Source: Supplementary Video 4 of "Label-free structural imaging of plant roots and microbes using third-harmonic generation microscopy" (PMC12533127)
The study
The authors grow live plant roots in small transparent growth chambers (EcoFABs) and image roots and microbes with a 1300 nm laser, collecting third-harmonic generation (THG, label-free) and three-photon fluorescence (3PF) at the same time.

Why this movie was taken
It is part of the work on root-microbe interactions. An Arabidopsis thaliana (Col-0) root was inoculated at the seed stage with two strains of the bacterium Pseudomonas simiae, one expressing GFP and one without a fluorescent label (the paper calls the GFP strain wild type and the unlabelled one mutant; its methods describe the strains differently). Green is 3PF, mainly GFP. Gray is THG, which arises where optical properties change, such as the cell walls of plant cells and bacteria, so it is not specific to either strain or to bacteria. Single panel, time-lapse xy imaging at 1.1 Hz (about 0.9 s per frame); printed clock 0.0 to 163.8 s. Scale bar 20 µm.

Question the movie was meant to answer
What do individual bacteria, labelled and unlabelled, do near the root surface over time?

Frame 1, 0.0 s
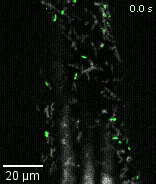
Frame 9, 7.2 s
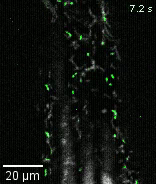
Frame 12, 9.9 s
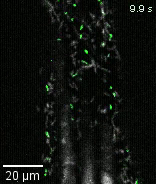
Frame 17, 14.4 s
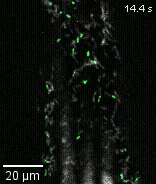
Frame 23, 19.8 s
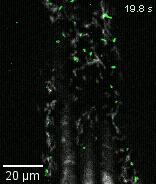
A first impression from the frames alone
Surface material moves as a graded stream, fastest on the mid-face and nearly still on the flanks. Seen: the wall bands creep toward the narrow end at about 0.045 µm/s. The branched cluster on the mid-face moves the same way at about 0.2 µm/s, and the star-shaped cluster on nearly the same track moves at roughly 0.1 µm/s or less. The U-shaped group, nearer one side, keeps pace with the wall, and most flank bacteria barely move. Single surface-held rods creep the same way at 0.3-0.4 µm/s. Inference: a shared direction with different speeds suggests shear in a thin liquid or mucilage layer over the root, rather than independent crawling. Root growth alone cannot move bacteria faster than the wall beneath them. Drainage, evaporation-driven flow, mucilage swelling and collective pulling by motile cells all remain possible.

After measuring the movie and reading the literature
Bacterial layer slides past a growing root
As an Arabidopsis root creeps forward at a normal growth speed, some bacteria at its sides stay behind and many ride along, while in one patch over the middle of the root 14 of 17 tracked objects moved towards the narrow (probably tip) end at more than twice the speed of the root wall, for reasons this single movie cannot settle.

What this movie cannot test comes first: there are no beads, non-motile cells, low-power scan or depth-resolved time-lapse, so the cause of the fast motion below stays open. It is one root and one plane.

A root pushing through its chamber moves relative to the bacteria around it. The wall band measured advances towards the narrow end at 0.044-0.048 µm/s in all five windows, about 164 µm/h, within the 50-300 µm/h published for Arabidopsis tips. Video 3, a depth stack of an inoculated Arabidopsis root, has its tip at the narrow upper end; the same orientation here is inference.

The reader's speed gradient is real. Among 156 long tracks, flank medians are 0.018-0.025 µm/s and the mid-face median 0.052. The flanks are mixed: 29% (left) and 48% (right) of tracks are nearly still, while others ride near wall speed. That excludes whole-frame drift and is what growth past a stationary medium should produce.

The unusual part is a patch of about 12 by 22 µm, not the whole mid-face. Of 17 objects tracked there, 14 exceed 0.09 µm/s, none moves rootward, and the median is 0.177, about four times the wall. Elsewhere on the face, fast objects fall from 9 of 25 early to 0 of 30 late, so the fast zone shrinks. Shuffled frames give no fast tracks and unrelated frames no direction. My first flow map suggested a steady 0.26; a fairer search gave 0.13-0.27 with 8 of 87 values rootward, so I withdraw 'steady'. The branched cluster crosses the patch at 0.25-0.30 and then slows to about the wall rate or less among dense bacteria.

Growth explains wall and flanks. It cannot alone explain the patch: a passive layer between a moving wall and a still medium moves no faster than the wall. An added liquid flow or a mucilage sheet being drawn in would fit, but the reader's 'shear' is at most half the answer and height was never measured. Pull by swimmers, laser effects and focus change remain: GFP objects drop from 21 to 2 per frame, and the wall dims as flank bacteria brighten. GFP displacements show no clear tipward bias.

The paper reports stationary, slow and fast bacteria and marks examples in Fig. 5b; neither it nor the supplement gives speeds, wall creep or flow. Nearest opened papers cover root growth rate, bacteria trapped in root mucilage and growth-driven displacement of colonies. What is left as new is one measured patch overtaking its wall.

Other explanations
A. Whole-frame drift: flank tracks near zero coexist with moving wall. Below 3%.
B. Focal change making tilted strands seem to slide: for, wall signal 35 to 21 while left-flank signal rises 24 to 48; height unmeasured. Against, objects keep identity (r 0.8-0.95 per step) over about 13 µm and 0 of 17 patch objects go rootward. Main cause about 8%; contributor likely.
C. Independent crawling: against, neighbour correlation 0.41, 94% of segments one way. About 5%.
D. Pull or stirring by swimmers: for, mid-face speed falls early to late (0.142 to 0.062, p=0.0003) as GFP objects fall 21 to 2 per frame, and the fast zone shrinks. Against, patch speed itself shows no significant decline (rho -0.29, p=0.25, n=17). GFP loss may be bleaching. About 15%.
E. Laser heating or contraction: for, GFP loss and settling of THG material during scanning. No control. About 15%.
F. Evaporation or drainage: untested; slight bulk motion occurs in an unperfused chip elsewhere.

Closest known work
Nearest for the explained part: PMC5498147 (passages opened), Arabidopsis tips advance 50-300 µm/h; same wall speed, no bacteria.
Nearest for the material: PMC10630192 (passages opened), swarming bacteria become nearly immobile on adhering to pine root mucilage, with branched strands; no stream relative to a growing wall in passages read.
PMC7545031 (passages opened): root growth dilutes and displaces Pseudomonas colonies, over hours; cites Dupuy & Silk 2016, which I did not find.
PMC8640753 (passages opened): B. subtilis density near tips over hours; not single clusters.
PMC7174594 (passages opened): slight bulk motion in an unperfused root chip.
PMC11574552 (opened, search terms matched only a reference).
Left as new: measured tipward motion of one patch of root-surface bacteria at about 4 times the wall speed. Not found in searches 13, 14, 21-24, 29, 30.

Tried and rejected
Went against my reading: the steady 0.26-0.27 at the patch core did not hold under a symmetric, GFP-blanked search (0.13-0.27, 8 of 87 values rootward), so 'five times the wall' and 'steady' are withdrawn. The fast zone shrinks: outside-patch objects above 0.09 go 9/25, 3/31, 0/30. GFP displacement at lags 1-3 shows no clear tipward bias, so a flow acting on swimmers is not shown; that test was not calibrated on a known flow. Some early PIV cells are rootward (-0.06 and -0.05).
Rejected: whole-frame drift; chance linking (shuffled frames) and chance matching (unrelated frames); speed tied to brightness (rho -0.07); fast objects being GFP swimmers (0 of 30 with GFP in over half their frames, a check, though bleaching limits this). PIV steps are coarse (0.056-0.07 µm/s). The patch borders were chosen after the flow map, so its p-value is optimistic.

